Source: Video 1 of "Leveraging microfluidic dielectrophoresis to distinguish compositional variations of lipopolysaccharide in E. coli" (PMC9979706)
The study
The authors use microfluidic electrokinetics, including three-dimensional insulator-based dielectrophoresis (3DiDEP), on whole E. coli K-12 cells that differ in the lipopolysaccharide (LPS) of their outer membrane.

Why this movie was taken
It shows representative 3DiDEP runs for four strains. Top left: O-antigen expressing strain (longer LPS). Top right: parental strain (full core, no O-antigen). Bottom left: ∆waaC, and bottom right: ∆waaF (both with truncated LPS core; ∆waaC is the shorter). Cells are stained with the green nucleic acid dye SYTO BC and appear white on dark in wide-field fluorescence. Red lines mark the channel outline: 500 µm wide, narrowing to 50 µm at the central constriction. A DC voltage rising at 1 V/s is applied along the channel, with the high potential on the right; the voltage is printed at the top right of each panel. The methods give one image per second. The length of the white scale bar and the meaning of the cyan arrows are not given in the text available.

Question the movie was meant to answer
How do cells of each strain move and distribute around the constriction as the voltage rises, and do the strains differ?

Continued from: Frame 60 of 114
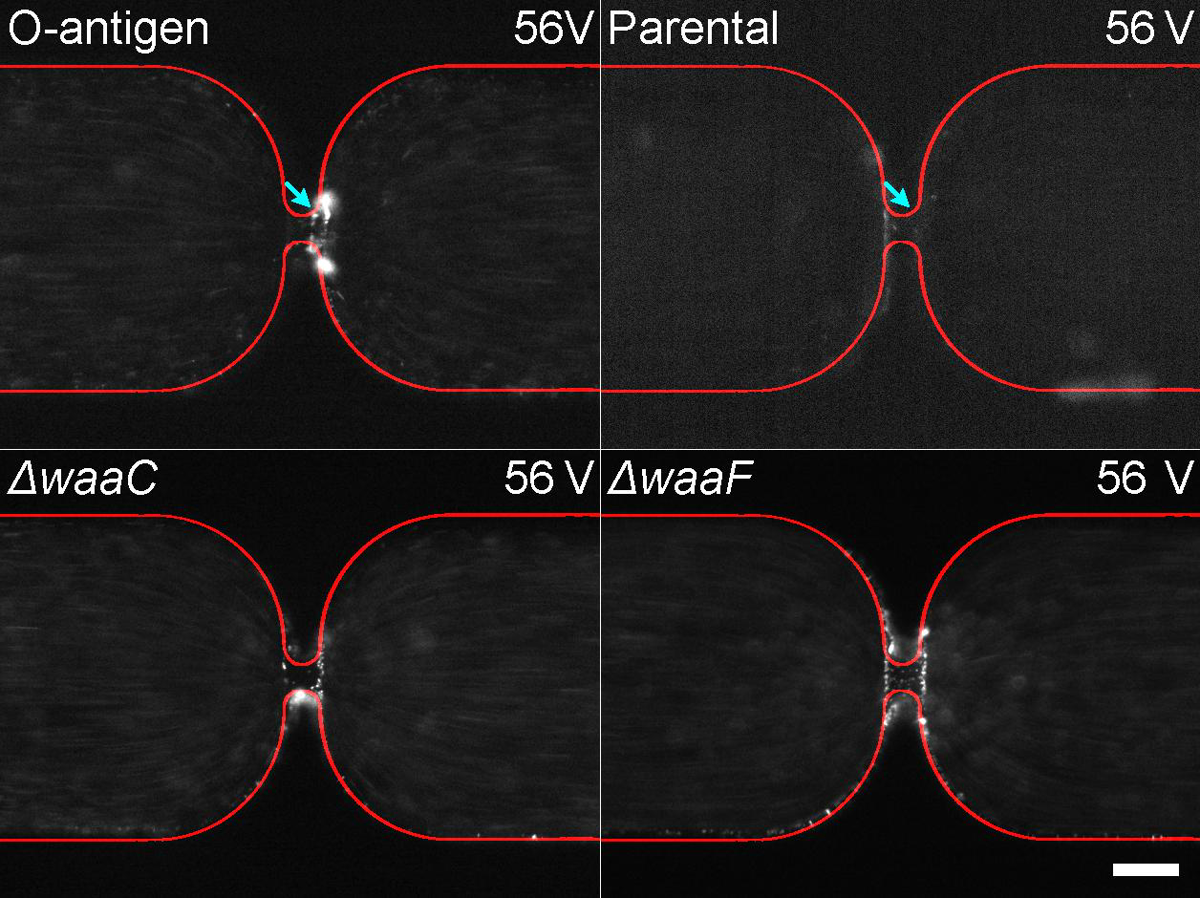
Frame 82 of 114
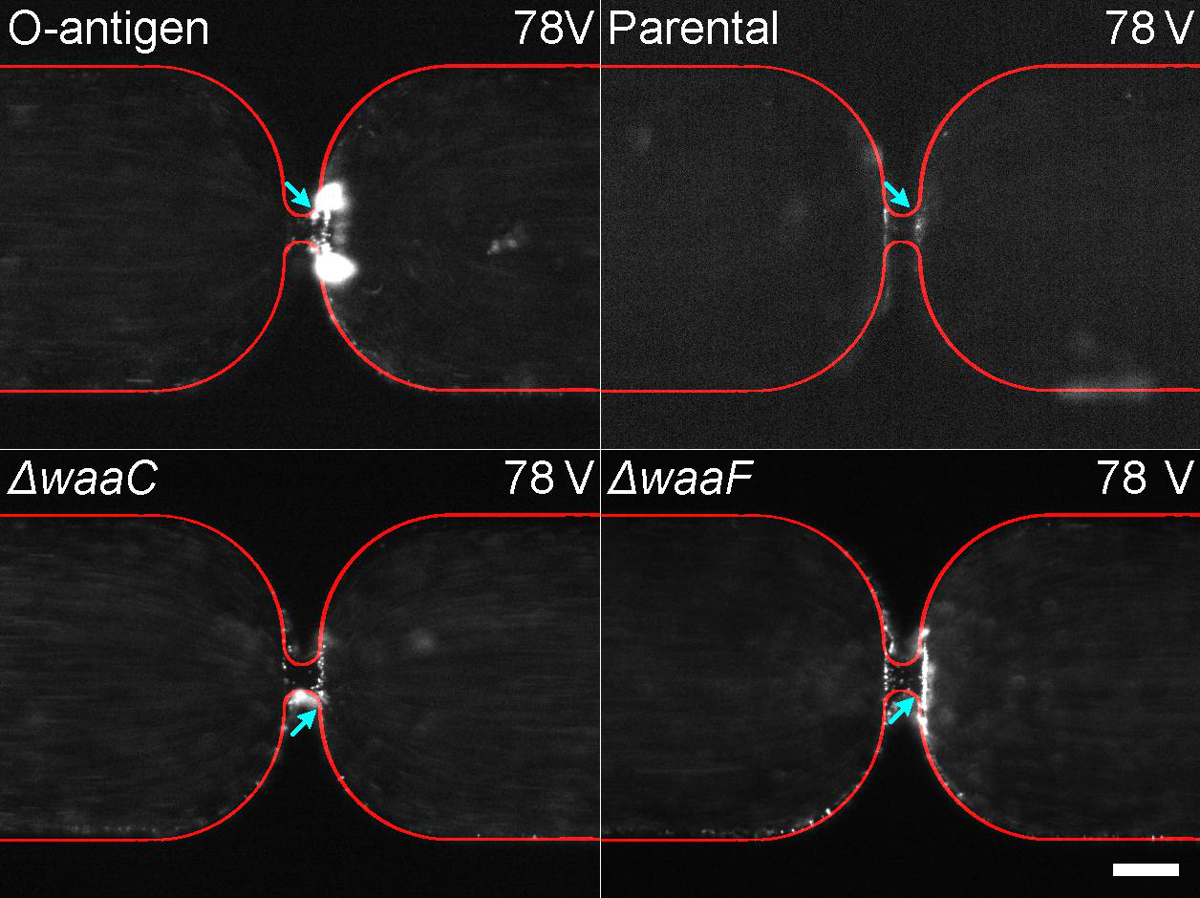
∆waaF cells are now being captured in quantity. Between 56 and 78 V, their scattered spots at the constriction's high-potential exit have joined into a nearly continuous line across it, with a small bulge starting downstream, while faint streams continue in the chambers. Capture on the same side as in the O-antigen strain points again to positive dielectrophoresis, which should have roughly doubled while electrophoresis rose about 1.4-fold.

O-antigen cells have kept packing onto both corners, and the masses are about twice as wide, partly through glare. A clump first appears beyond the exit at 69 V, creeps away from it more and more slowly, and by 78 V is nearly halted about 280 µm out. Cells nearby stream past much faster, so it is probably dragging along or tethered to a channel surface rather than held by the field maximum.

Parental cells show a small but clearer gain at the exit, and a thin line also strengthens on the entry side of the throat, so some cells are held where they arrive. ∆waaC cells gain modestly at the exit; their bright lower patch predates the arrow that appears at 76 V. The arrows came at 23 V for O-antigen, 51 V for parental, 58 V for ∆waaF and 76 V for ∆waaC. If they mark trapping onset, the threshold rises as LPS shortens, but a threshold in one run also depends on cell supply and adhesion.

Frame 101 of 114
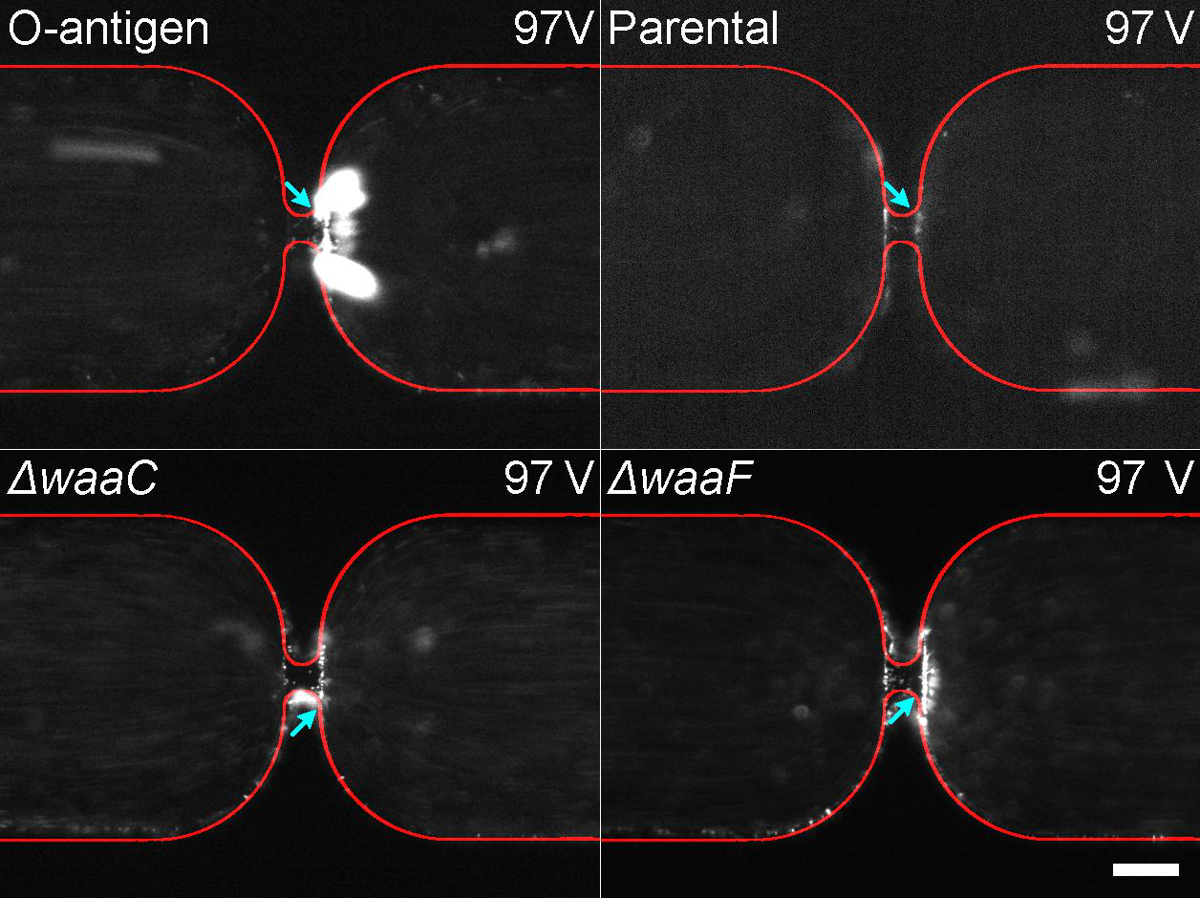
O-antigen cells keep arriving faster than they leave, and the trap is now growing downstream. From 78 to 97 V both corner masses lengthen into the chamber, the lower one by about 30 µm, leaning away from the midline much as the field fans out. Cells probably pack or chain along field lines onto those already captured, aided by adhesion and stretched by electrophoretic pull; glare exaggerates the size. The signal bridging the exit has also thickened, though it fluctuates from second to second.

Supply continues: a roughly 160 µm streak appears upstream at 97 V, absent a second earlier. At 21–25 V, O-antigen streaks were only about 0.4 times as long as the distance the cell covered in a second; one advanced 86 µm from 21 to 22 V. On that scale the new streak implies about 370 µm/s if it is one moving clump, roughly four times faster, as expected for electrophoresis rising linearly with voltage, though its direction is unresolved.

∆waaF cells have thickened their line into a shallow bulge beyond the exit, which stops growing at about 90–93 V. ∆waaC cells are now accumulating steadily: their exit signal above the starting level nearly doubles, while dielectrophoresis should have risen about 1.5-fold, though the amount stays far below the O-antigen mass. Parental exit deposits barely change, and parental cell supply is uncertain.

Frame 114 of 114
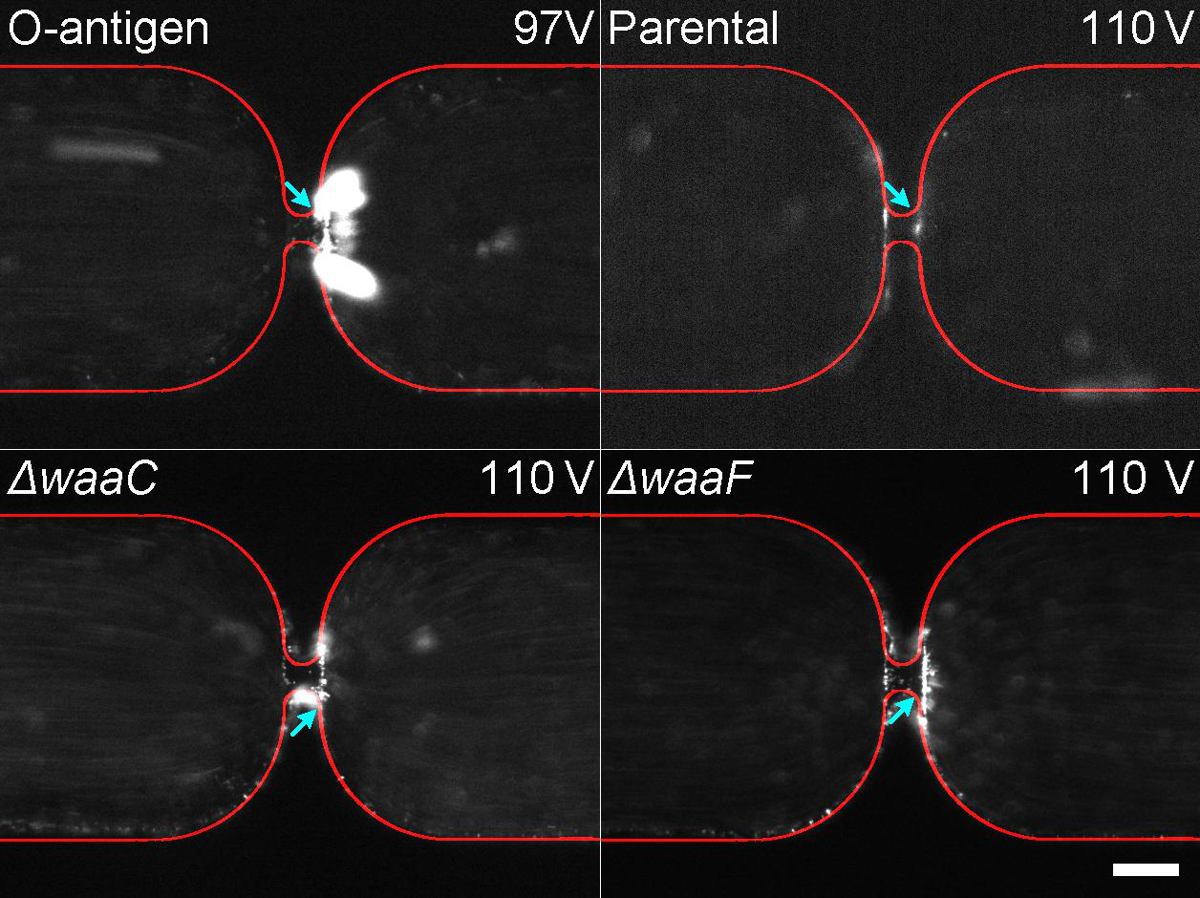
The O-antigen run has ended: its panel stays frozen at 97 V, streak included, so it shows neither stability nor further growth of that trap. In the other three strains, voltage rises 1.13-fold to 110 V and dielectrophoresis should rise about 1.3-fold, yet none builds a comparable mass.

∆waaC cells keep gaining, with about a third more signal in a denser line across the high-potential exit. A stub of cells at the lower corner builds from about 102 V. From 107 to 109 V a tail about 25 µm long leans out from it into the chamber, then is largely gone by 110 V. It is probably a chain or clump held only briefly before electrophoresis or flow pulled it off, suggesting capture and loss are still near balance at that corner.

∆waaF cells keep their line, but lose about a fifth of their exit signal as the bulge breaks up into short chains pointing downstream; cells now probably escape faster than they are replaced. Parental cells keep a small bright spot at the exit, and the line on the entry side of the throat strengthens slightly. The O-antigen strain traps most and, if arrows mark onset, earliest; the arrow voltages of all four strains follow LPS length. The amounts captured do not, since ∆waaF exceeds ∆waaC and parental, and the weak parental signal prevents a fair comparison.

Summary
Negatively charged E. coli are moved mainly by electrophoresis, against any opposing electroosmosis, while dielectrophoresis acts where the constriction steepens the field. At 0 V (frames 1–5, 0–4 s), parental and ∆waaC cells already drift in opposite directions; ∆waaC cells move fastest along the midline and barely at the walls, as pressure flow would carry them. At the 9–10 V labels (frames 12–15) O-antigen, ∆waaC and ∆waaF cells abruptly start toward the high-potential side, and ∆waaC reverses its drift. Between 21 and 39 V (frames 25–43, 24–42 s), O-antigen cells accumulate at the exit on that side, where positive dielectrophoresis would pull them back toward the throat; ∆waaF cells begin on a smaller scale. Dense O-antigen masses stand there by 56 V (59 s) and lengthen downstream until the panel freezes at 97 V (100 s). ∆waaF cells form a line across the exit by 78 V (81 s), peak at about 90–93 V and then lose about a fifth of their signal. ∆waaC cells gain slowly but steadily to 110 V (113 s); parental cells show small gains on both sides of the throat. Adhesion probably contributes, since spots were fixed there at 0 V.

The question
The movie answers this partly. Cells converge on the constriction, fan out beyond it and accumulate mainly at its high-potential exit as voltage rises (frames 25–114). The strains clearly differ in amount: O-antigen cells build massive deposits (frames 43–101), ∆waaF cells a line (frame 82 onward), and ∆waaC cells a weaker line that is still growing at the end (frame 114). Parental gain is slight, but weak signal, unknown cell supply and a fast starting flow make that comparison unfair. The arrows appear at 23 V (O-antigen), 51 V (parental), 58 V (∆waaF) and 76 V (∆waaC). If they mark trapping onset, the threshold rises as LPS shortens, although the criterion is the authors' and ∆waaF signal already rises well before its arrow. Amount captured does not follow length so neatly. One run per strain cannot separate polarizability, mobility, adhesion and cell number.

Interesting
First, O-antigen cells pack into bulky lobes leaning into the chamber, whereas ∆waaF cells stay in a thin line fringed late on by short chains. O-antigen may strengthen cell–cell cohesion, or more cells may simply have been captured. In other work ∆waaC and ∆waaF cells auto-aggregate more than their full-core parent (PMC4483631), so truncation alone would not predict weaker cohesion, which slightly favours stronger capture. Confidence is low. Matching cell density and then switching off the field would show whether the lobes disperse.

Second, signal between the O-antigen lobes rises but fluctuates strongly from about frame 86 to 101 while the lobes stay saturated. Cells near the midline, where the field gradient is probably weaker, may be caught and lost within seconds. The brief ∆waaC tail at 107–109 V suggests similar turnover. Confidence is moderate; faster imaging of sparsely labelled cells would measure residence times.

Third, three suspensions start within about a second of one another at the 9–10 V labels, with no gradual response at 5–8 V. Release from a surface cannot explain this, because ∆waaC cells were already moving freely with the flow, and a linear ramp acting throughout should have moved them earlier. The field was probably switched on near 10 V, the starting voltage of a published linear-sweep protocol (PMC3797743). Confidence is fairly high; a recorded current trace would settle it.

